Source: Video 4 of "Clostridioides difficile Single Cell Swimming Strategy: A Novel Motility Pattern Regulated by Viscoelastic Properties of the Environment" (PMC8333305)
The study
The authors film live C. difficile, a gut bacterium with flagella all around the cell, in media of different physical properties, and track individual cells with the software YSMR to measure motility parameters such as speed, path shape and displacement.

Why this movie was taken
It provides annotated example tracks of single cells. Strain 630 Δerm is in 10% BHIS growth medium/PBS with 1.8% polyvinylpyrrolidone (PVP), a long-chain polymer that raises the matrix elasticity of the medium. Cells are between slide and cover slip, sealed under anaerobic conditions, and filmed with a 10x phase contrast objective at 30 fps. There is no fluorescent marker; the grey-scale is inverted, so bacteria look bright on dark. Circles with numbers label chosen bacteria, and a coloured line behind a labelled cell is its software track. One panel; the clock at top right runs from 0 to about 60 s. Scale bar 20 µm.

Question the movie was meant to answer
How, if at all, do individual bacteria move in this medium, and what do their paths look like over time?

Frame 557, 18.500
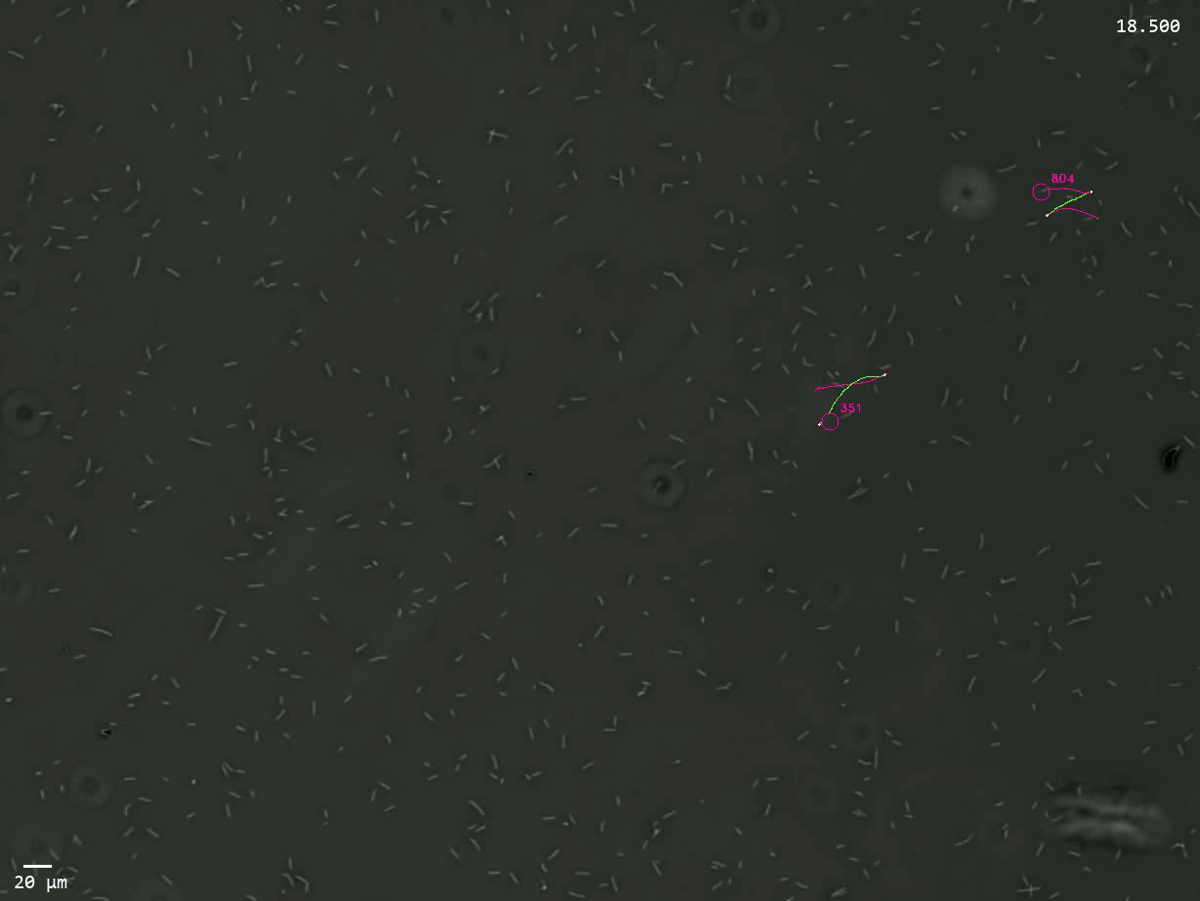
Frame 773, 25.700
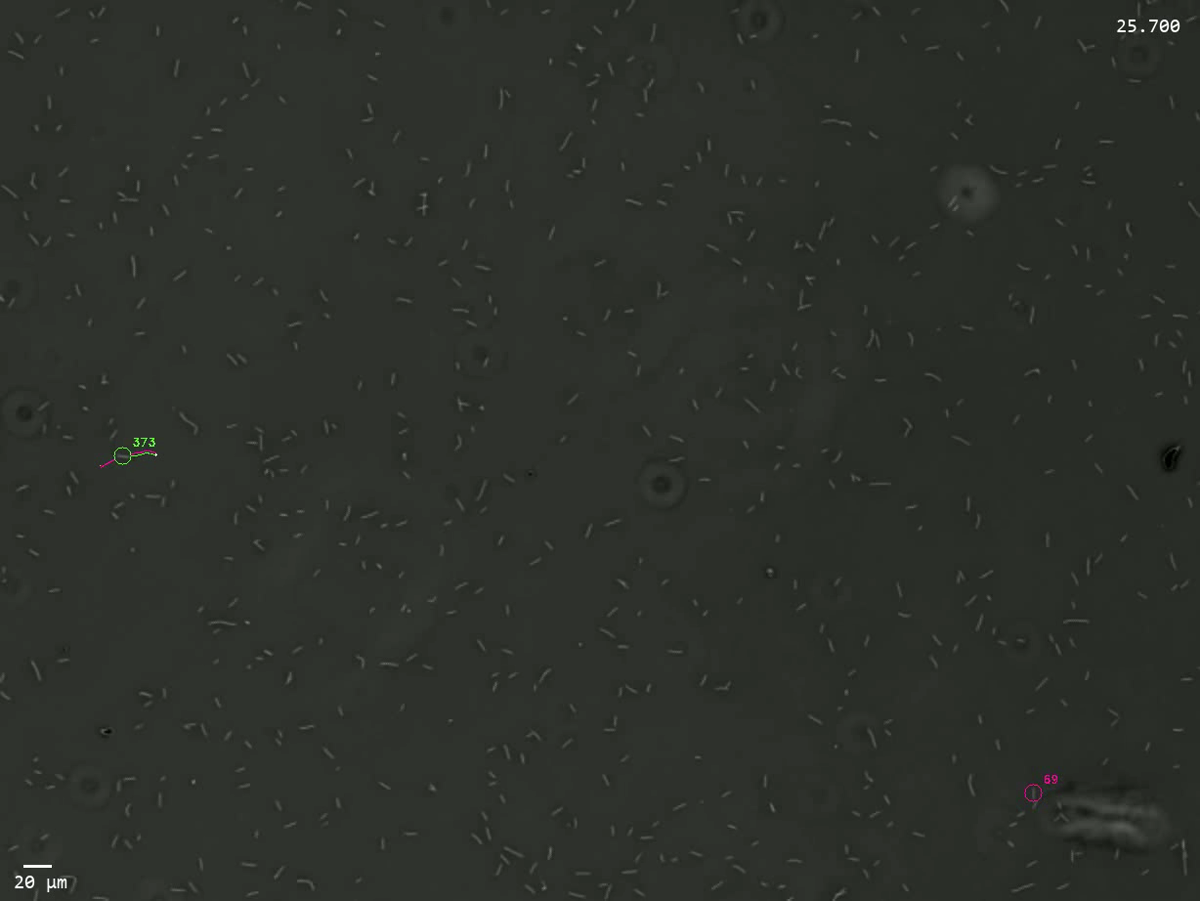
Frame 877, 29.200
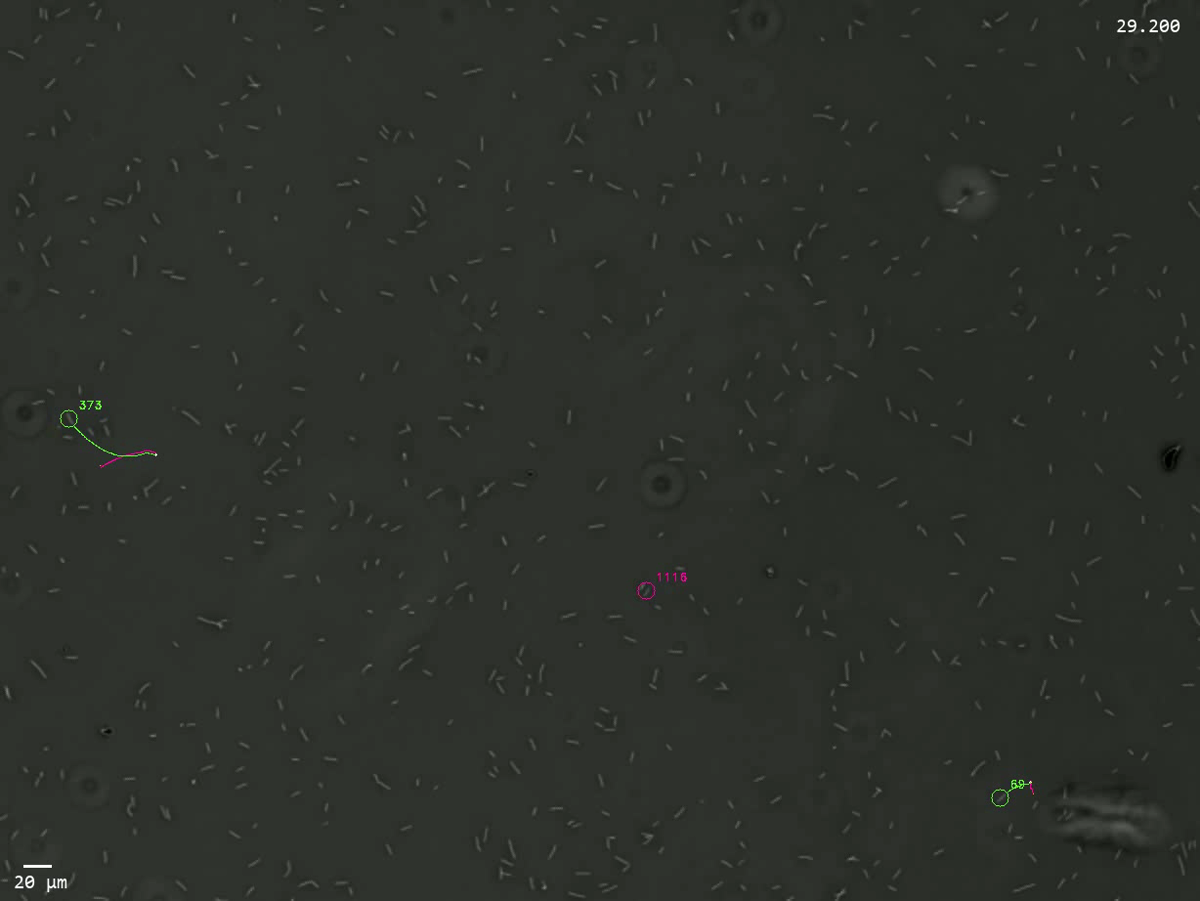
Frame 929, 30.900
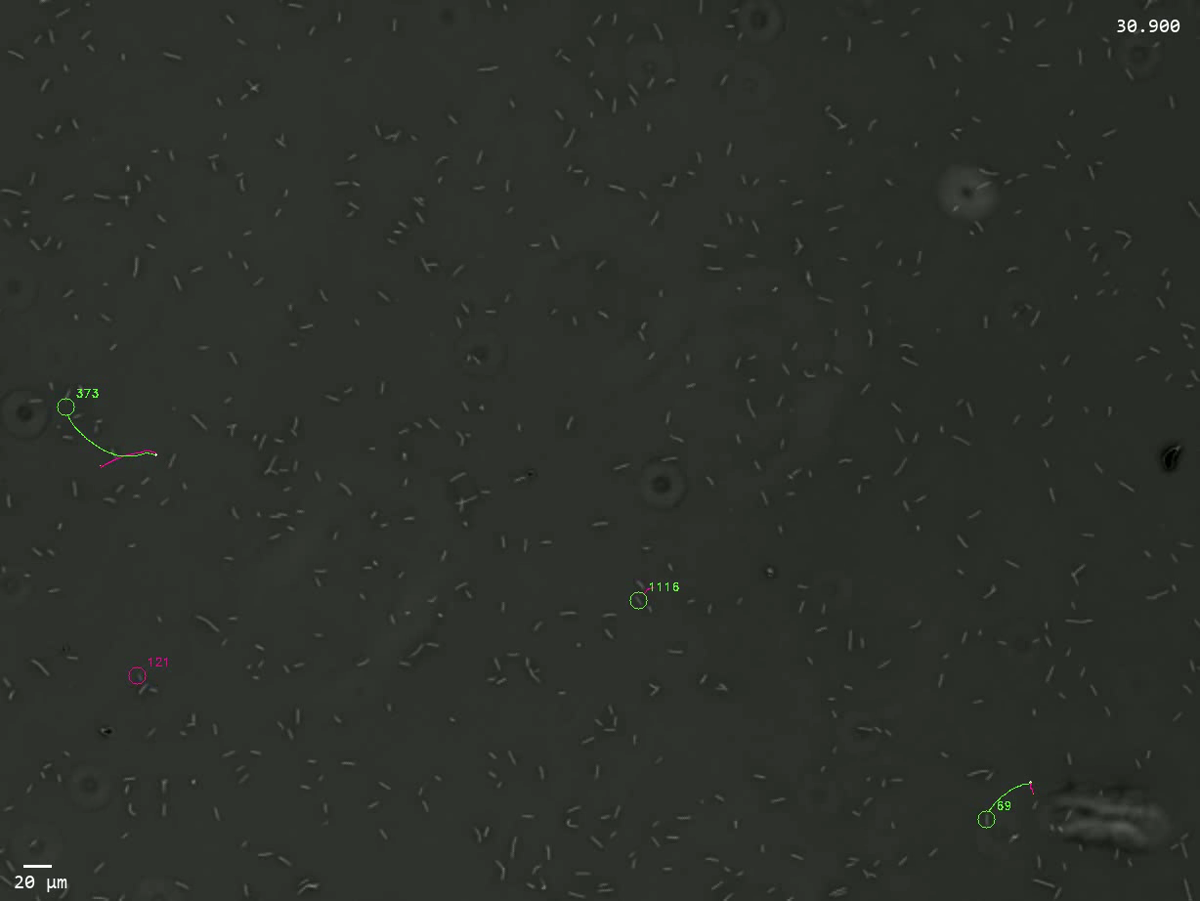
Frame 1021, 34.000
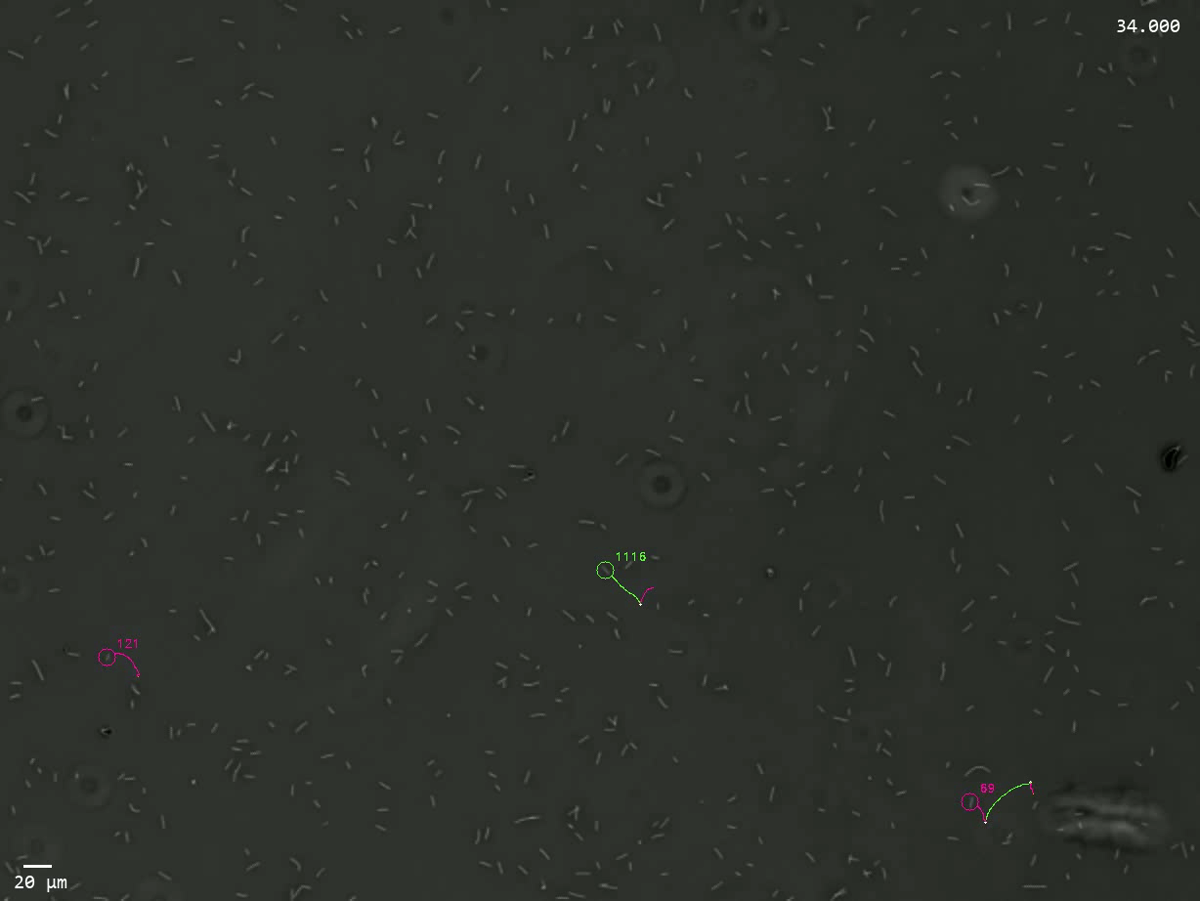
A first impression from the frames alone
Large body swings during weak thrust look too fast for passive Brownian rotation. Frames: 69's axis swings by about 75 degrees in roughly 1 s as it slows, 1116 curls tightly before backing out, and 1444 rotates by about 45 degrees at a stop. Established: rotational diffusion falls steeply with rod length, and a rod several micrometres long in water should wander by only about 10-20 degrees in a second, less in a more viscous polymer solution. Inference: the swing is probably driven by flagella, for instance filaments at both ends pushing against each other while a bundle is handed over, or by elastic recoil of the polymer. This could be the step that sets the exit angle.

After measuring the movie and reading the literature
Gut bacteria keep turning while they reverse
In one film of C. difficile in a polymer solution, reversing cells longer than 5 µm turned about as fast as while swimming and on average faster than the few non-swimmers measured, so very large swings at a stop are rare and not a usual reorientation step.

The first reader saw cells turn sharply as they slowed to reverse, judged this too fast for Brownian motion, and proposed a flagella-driven step that sets the exit direction. What drives the turn cannot be tested here: no flagella are visible, and there is no non-motile control in this medium.

One of three named swings is as described. Cell 69, about 7 µm long, turns 47 degrees in 0.3 s as it halts, then holds its angle; no cell lies within 18 µm in the image. Cell 1444 turns 74 degrees in 1 s but almost touches a neighbour. Cell 1116 curls mostly while still swimming, beside another cell.

Those were picked by eye, so I tracked the field: 6,008 reversals in 1,523 track fragments. Median turning is 19 degrees in a second for 3-5 µm cells and 9 for the longest. Turns over 45 degrees occur in 1.5% of 1,287 reversals at cell 69's length, against 3.6% of 497 run windows. A peak above 120 degrees per second, as in cell 69, occurs in 6 of about 1,287. The 1.6% PVP part of Video 5 gives similar medians (572 reversals).

More than Brownian motion? Probably, on average. Drifting non-swimmers of equal length turn about 2-3 times less, but there are only 5 to 22 tracks per length class, and some make single large excursions too.

A special step at the stop? Above 5 µm, mostly no. Rotation neither vanishes with thrust nor rises much; in 3,544 reversals of 5-9 µm cells it continues in the pre-stop direction and changes sign about one frame after swimming direction flips. This looks like a curved run carried through the stop and partly retraced. Three results go the other way. Cells of 3-5 µm turn faster at the stop (42 versus 32 degrees per second), and 171 of about 1,553 of their reversals peak above 120 degrees per second against 4 of 405 runs, though runs were selected for steadiness. Brief peaks above 80 degrees per second are commoner at reversals in every length class. And reversals at 3.2% PVP appear large, but many inspected ones are overlaps and most were not inspected. What sets the exit angle remains untested.

The paper reports reversals without obvious reorientation, and Figure 3A draws cell 69's sharp turn without comment. I did not open the images of Figures 1-2, the supplementary figure images or Data_Sheet_2. The nearest opened result is E. coli reversals, mostly without but sometimes with large body rotation. What is left is a measured C. difficile case.

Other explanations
1) Brownian rotation alone: unlikely for the average (about 0.1), by the same-field comparison; not excluded for individual swings in short cells. Cell 69's 57 deg in 1 s exceeds the 32 deg 90th percentile for its length, but from only 9 comparator tracks.
2) Stop-specific flagellar event (partial unbundling, opposed bundles or hand-over between poles): about 0.3 as a real contributor. For: 3-5 µm cells show extra turning at the stop and 171 of about 1,553 reversals peak above 120 deg/s against 4 of 405 runs; peaks above 80 deg/s are commoner at reversals than in runs in all four length classes; cell 69's burst and plateau; unresolved large turns at 3.2% PVP. Against: in the three classes above 5 µm large net turns are not commoner at stops than in runs, and mean rate rises little or not at all. Run windows were selected for steady speed above 5 µm/s, so peak comparison is biased towards reversals. At cell 69's length, 6 of about 1,287 versus 1 of 497 is too few to separate.
3) Collision: possible for 1444 and for 1116's curve; no in-plane neighbour for 69. Swings above 45 deg are about as frequent with neighbours beyond 15 µm, though at 6.5-8 µm they are 4.7% of 43 events within 7 µm versus 1.2% of 727 beyond 15 µm. About 0.1 as a general cause.
4) Elastic recoil: rotation first continues the same way, against recoil as the cause of the swing; later sign change cannot separate recoil from retracing. About 0.1. No rheology test.
5) Out-of-plane tilt: minor in bulk (minimum/median length 0.87 in large swings, 0.91 in small); cannot be measured.
6) Tracking error: the ten largest isolated events in 6-10 µm cells show visible body rotation by eye, but 6,008 events were not hand-checked.
These percentages overlap since causes can act together.

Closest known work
Nearest opened: PMC7326100 (passages), E. coli swarmer cells (delta-cheY). Most reversals keep the body axis, in some the body rotates significantly as filaments roll to the other pole. Same: mostly small, sometimes large body rotation at reversal. Different: E. coli, jammed cells, visible flagella. Left as new: only the body-angle distribution at C. difficile reversals in PVP, by cell length, against runs and a few non-swimmers.
PMC8333305 (source, opened): same cells; reversal without obvious reorientation; no body-axis angle in the parts read.
PMC3329434 (passages): E. coli tumbles as active rotational diffusion, about 3.5 rad2/s. Same idea of motor-driven turning; differs in run-tumble.
PMC5435708 (passages): longer E. coli turn less and run-stop/reverse. Same length trend; drug-elongated E. coli.
PMC4938119 (passages): polymer lowers tumbling, wobble and rotational diffusion of E. coli; no reversal analysis in passages read.
PMC10098170: word search only, no matches for turnaround, reorient, reversal, angle or tumbl.
PMC7522084, PMC7940165: search entries only, not opened.

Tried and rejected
First detection script returned nothing, rerun faster. The tracker missed cell 69's event because of its label, so labelled cells were measured inside their circles, with neighbour contamination in 1116 and 1444. Stuck cells served only as noise floor. The 3.2/3.6% PVP reversals were set aside because many inspected ones are overlaps, but about 5 of 12 look isolated, so they are unresolved, not refuted. Long-cell turns at reversals are smaller than in runs (9 versus 14 deg, 8-14 µm), so 'equal turning' is not exact. Turning at the stop correlates with the net 2.5 s turn (r = 0.58; pre-stop run 0.64, post-stop 0.34), but stop and run are parts of that total, so this does not show what sets the exit angle. Correlations of neighbouring times are inflated by smoothing. Tests not possible here: labelled flagella, non-motile mutant, rheology, depth.

